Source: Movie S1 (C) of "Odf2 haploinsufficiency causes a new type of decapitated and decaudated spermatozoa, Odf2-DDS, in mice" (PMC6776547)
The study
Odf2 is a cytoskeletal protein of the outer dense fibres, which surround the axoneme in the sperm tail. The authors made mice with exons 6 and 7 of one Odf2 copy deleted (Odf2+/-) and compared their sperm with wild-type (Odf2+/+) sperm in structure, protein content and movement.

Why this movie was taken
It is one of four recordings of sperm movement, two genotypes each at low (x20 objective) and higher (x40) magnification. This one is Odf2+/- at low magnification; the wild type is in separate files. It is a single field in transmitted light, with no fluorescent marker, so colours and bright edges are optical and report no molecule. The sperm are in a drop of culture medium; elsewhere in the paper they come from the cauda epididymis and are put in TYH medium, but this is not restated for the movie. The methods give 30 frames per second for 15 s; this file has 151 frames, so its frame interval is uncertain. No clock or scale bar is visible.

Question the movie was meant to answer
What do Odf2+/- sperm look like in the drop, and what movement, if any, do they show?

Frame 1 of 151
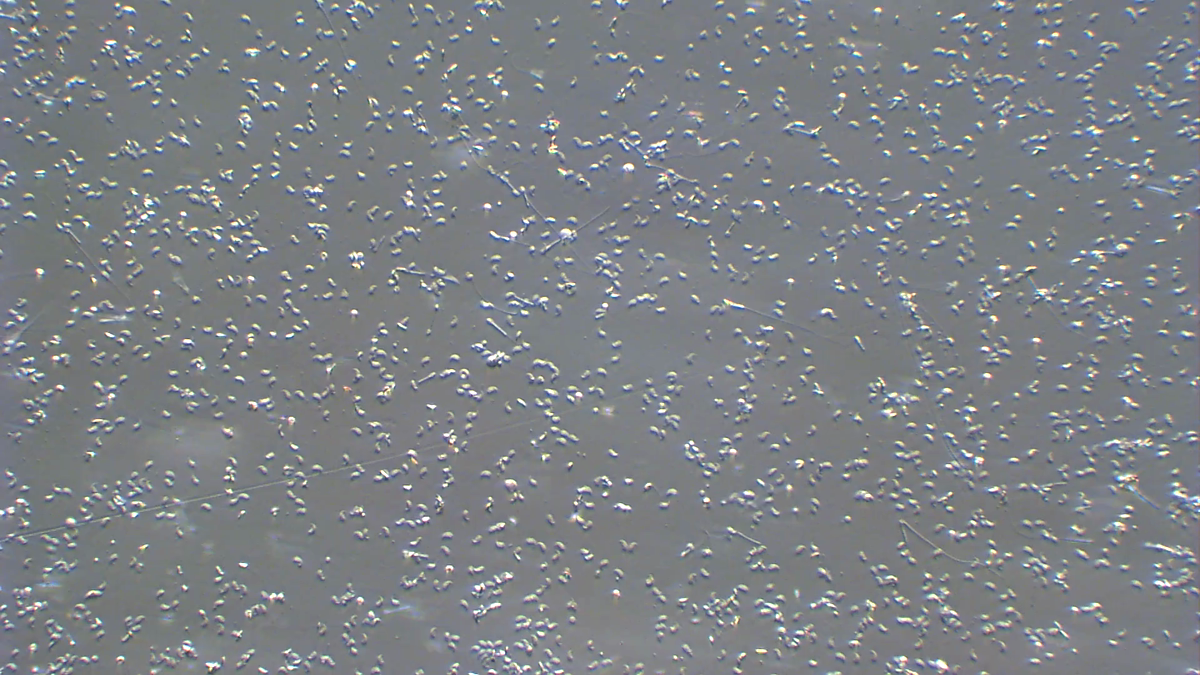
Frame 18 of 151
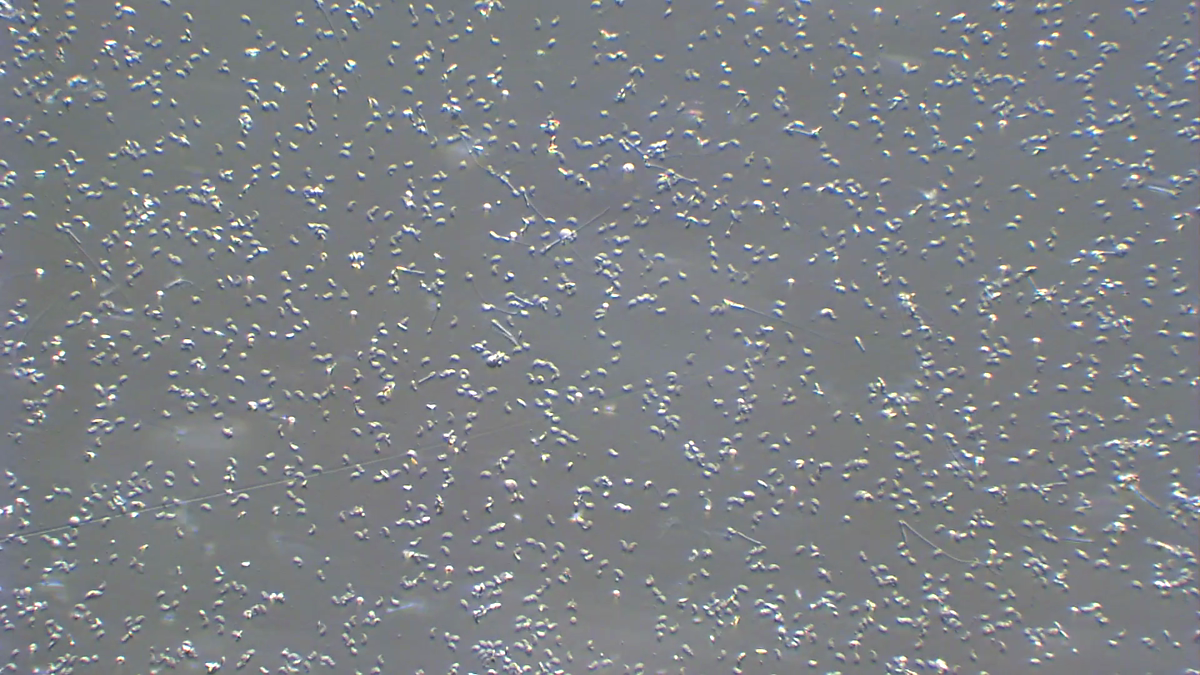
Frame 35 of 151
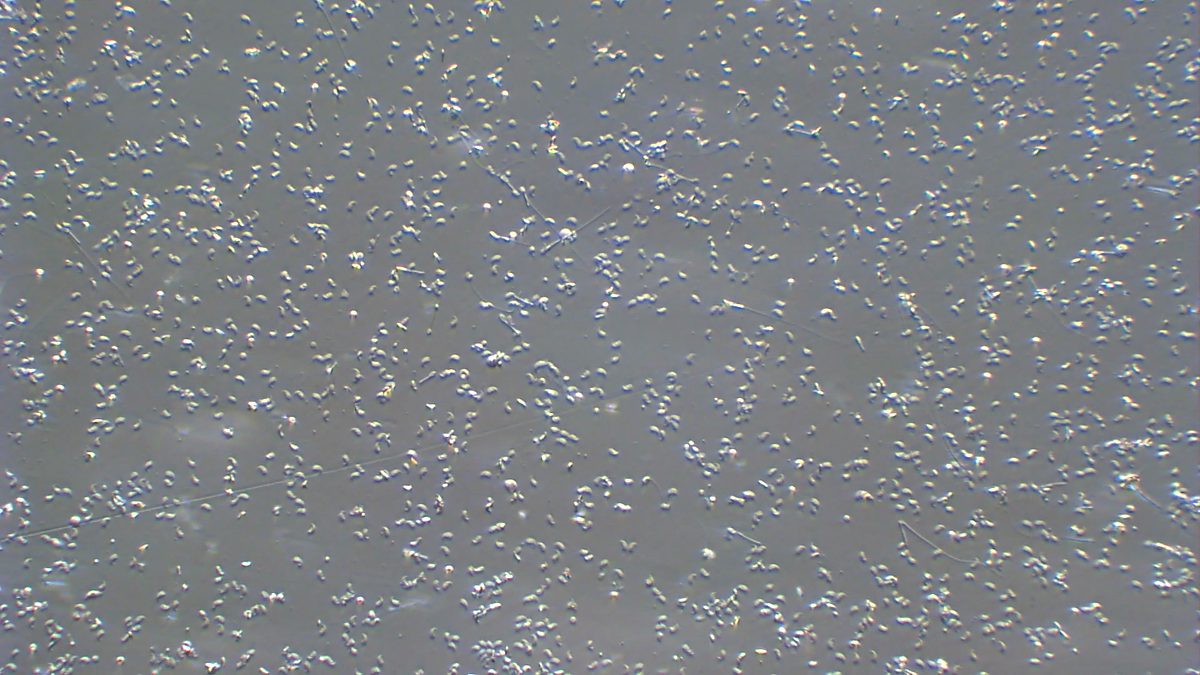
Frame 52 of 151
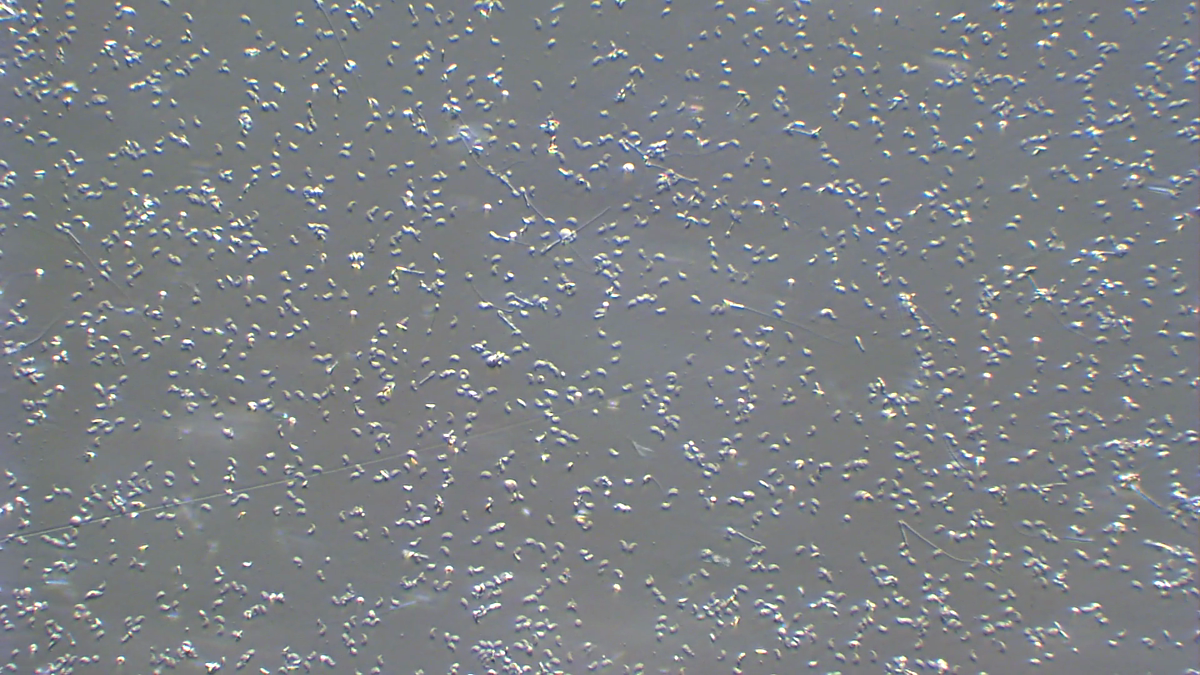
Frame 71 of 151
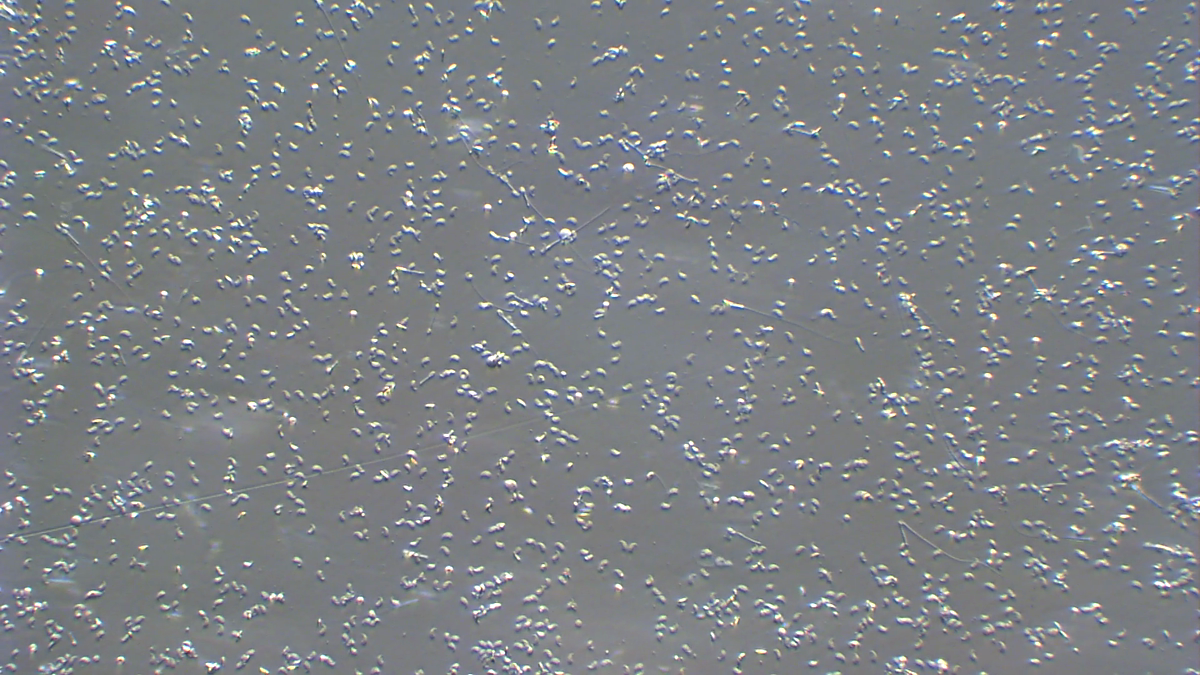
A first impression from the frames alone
A slow shared drift of the medium passes over a layer of heads that does not move. The notes reject a common current as the cause of swimming but do not describe a slower background drift. Seen in frames: the broad lower-left blur creeps rightward and upward by roughly five to seven head lengths across the movie. The streak and smaller blurs below it shift the same way by about one to two head lengths, and the upper-middle blur also goes up and slightly right. The sharp heads keep their places throughout. Inference: there is gentle flow that differs with depth, and the heads are attached to the glass or lie in its near-still boundary layer. If so, still heads are not a test for flow, and slow headway toward the right or upper right by any tail needs correcting for drift. The fast swimmers on opposite headings remain active in this reading.

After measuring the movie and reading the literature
Slow drift past a still layer of sperm
In one recording of Odf2-mutant mouse sperm, most blurred, slowly moving bodies in the left and middle of the view drift together toward the upper right while nearly all the sharp sperm heads stay still, probably because the drop has a weak current.

Not tested first: drift was not subtracted from tail paths, no beads exist, depth dependence is unproven (Spearman 0.35, p 0.09), and the other three movies cannot answer, because injected drift was missed in them at amplitudes of 10 and 20 grey levels.

A drop of medium is rarely at rest, and cells on its floor may not show it. This movie was made to show that tailless Odf2+/- headnecks are immotile. The first reader noticed blurred bodies creeping past heads that stay put.

The pixels agree, for part of the field. The head layer moves less than one pixel, and 991 of 1,066 matched heads move no more than 1.5 px. Meanwhile the broad lower-left blur travels 63 px right and 47 px up, about seven head lengths; the upper-middle blur, streak and small blur move the same way by less. Of 25 slow tracked bodies 19 go up-right, including 14 of 17 blurred ones and 15 of 17 at left and centre, but only 4 of 8 on the right. A test that picks no bodies finds up-right drift at left and centre at three lags, and nothing consistent on the right. Over the whole field its peak was matched by 1 of 20 shuffled controls, so the tracks carry the main weight. Of 75 heads that did shift, 27 moved up-right and 3 the opposite way.

Instrument causes fit poorly. Stage or focus drift would carry the heads, and raw sharpness is flat. Marks in the optics would not move. Sinking under oblique light is not fully excluded for small blurs, though the broad blur shows no steady width change. Unrelated swimming may explain the right side. By inference, a weak current past a near-still floor layer is likeliest (about 75%); its cause is unknown.

So still heads do not test for current; that follows from wall physics. Whether heads are attached is unknown. Six fast tracks go in several directions, so a common current does not explain them all. Tailless headnecks, mostly alive (76% of 200), need no flow to explain stillness.

The paper's passages, Movie S1 page and Fig. 4 do not report drift. Advection of sperm and flow in drops are known (PMC4031982; PMC9682619). This is a quality-control note on one recording, an ordinary preparation artefact, not new biology.

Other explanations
1. Stage, camera or whole-focus drift (about 2%): would move heads equally; they move <1 px in the opposite sense, raw sharpness flat at 52.6-53.9.
2. Optical dirt or lamp marks (about 1%): would stay fixed; bodies move by different amounts.
3. Unrelated slow swimming or tail-driven motion (about 14%): fits the mixed right side (4 of 8) and six exceptions; does not predict 15 of 17 at left and centre. Swimmers aligned by a current would still need a current.
4. Sinking bodies displaced sideways under oblique light (about 8%): predicts a common heading; the broad blur's width shows no steady change, but small blurs were not tested for this.

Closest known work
Nearest: PMC4031982 (opened in passages): sperm in imposed flow, speed rising about linearly from the wall, velocity as swimming plus advection. Same: the correction proposed; differs: controlled channel, live swimmers.
PMC9682619 (opened in passages): evaporating drops develop internal flow that drags suspended material. Same: one candidate cause; differs: no sperm, evaporation not shown here.
PMC9546881 (opened in passages): CASA simulation with a drift coefficient set to zero.
PMC7794428 (opened in passages): coral sperm sticking to slides lowers apparent motility.
PMC10444754 (opened in passages): evaporation moves bacteria in drops.
Left as new: only that this one recording shows such a drift.

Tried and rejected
Raw template tracking underestimated the broad blur (+22,+33 up), held by still heads; masked fits replaced it. It also gave a central band moving only up 14 px and one body +74 right, 12 down. Sharpness fall in a check came from my interpolation (raw flat). A check returned nothing. Fits failed or were poor for 405,608; 1065,640; upmid2 and are not used. My earlier statement that shuffling abolishes the signal was too strong. My earlier claim of sharp creeping bodies is withdrawn: of the six slow tracks in a check, five go up-right and one right-down; three of the five lie 9-19 px from bodies already counted and one touches the frame edge. No conversion to micrometres per second: no scale bar, 54 of 150 frame steps are near-duplicates.

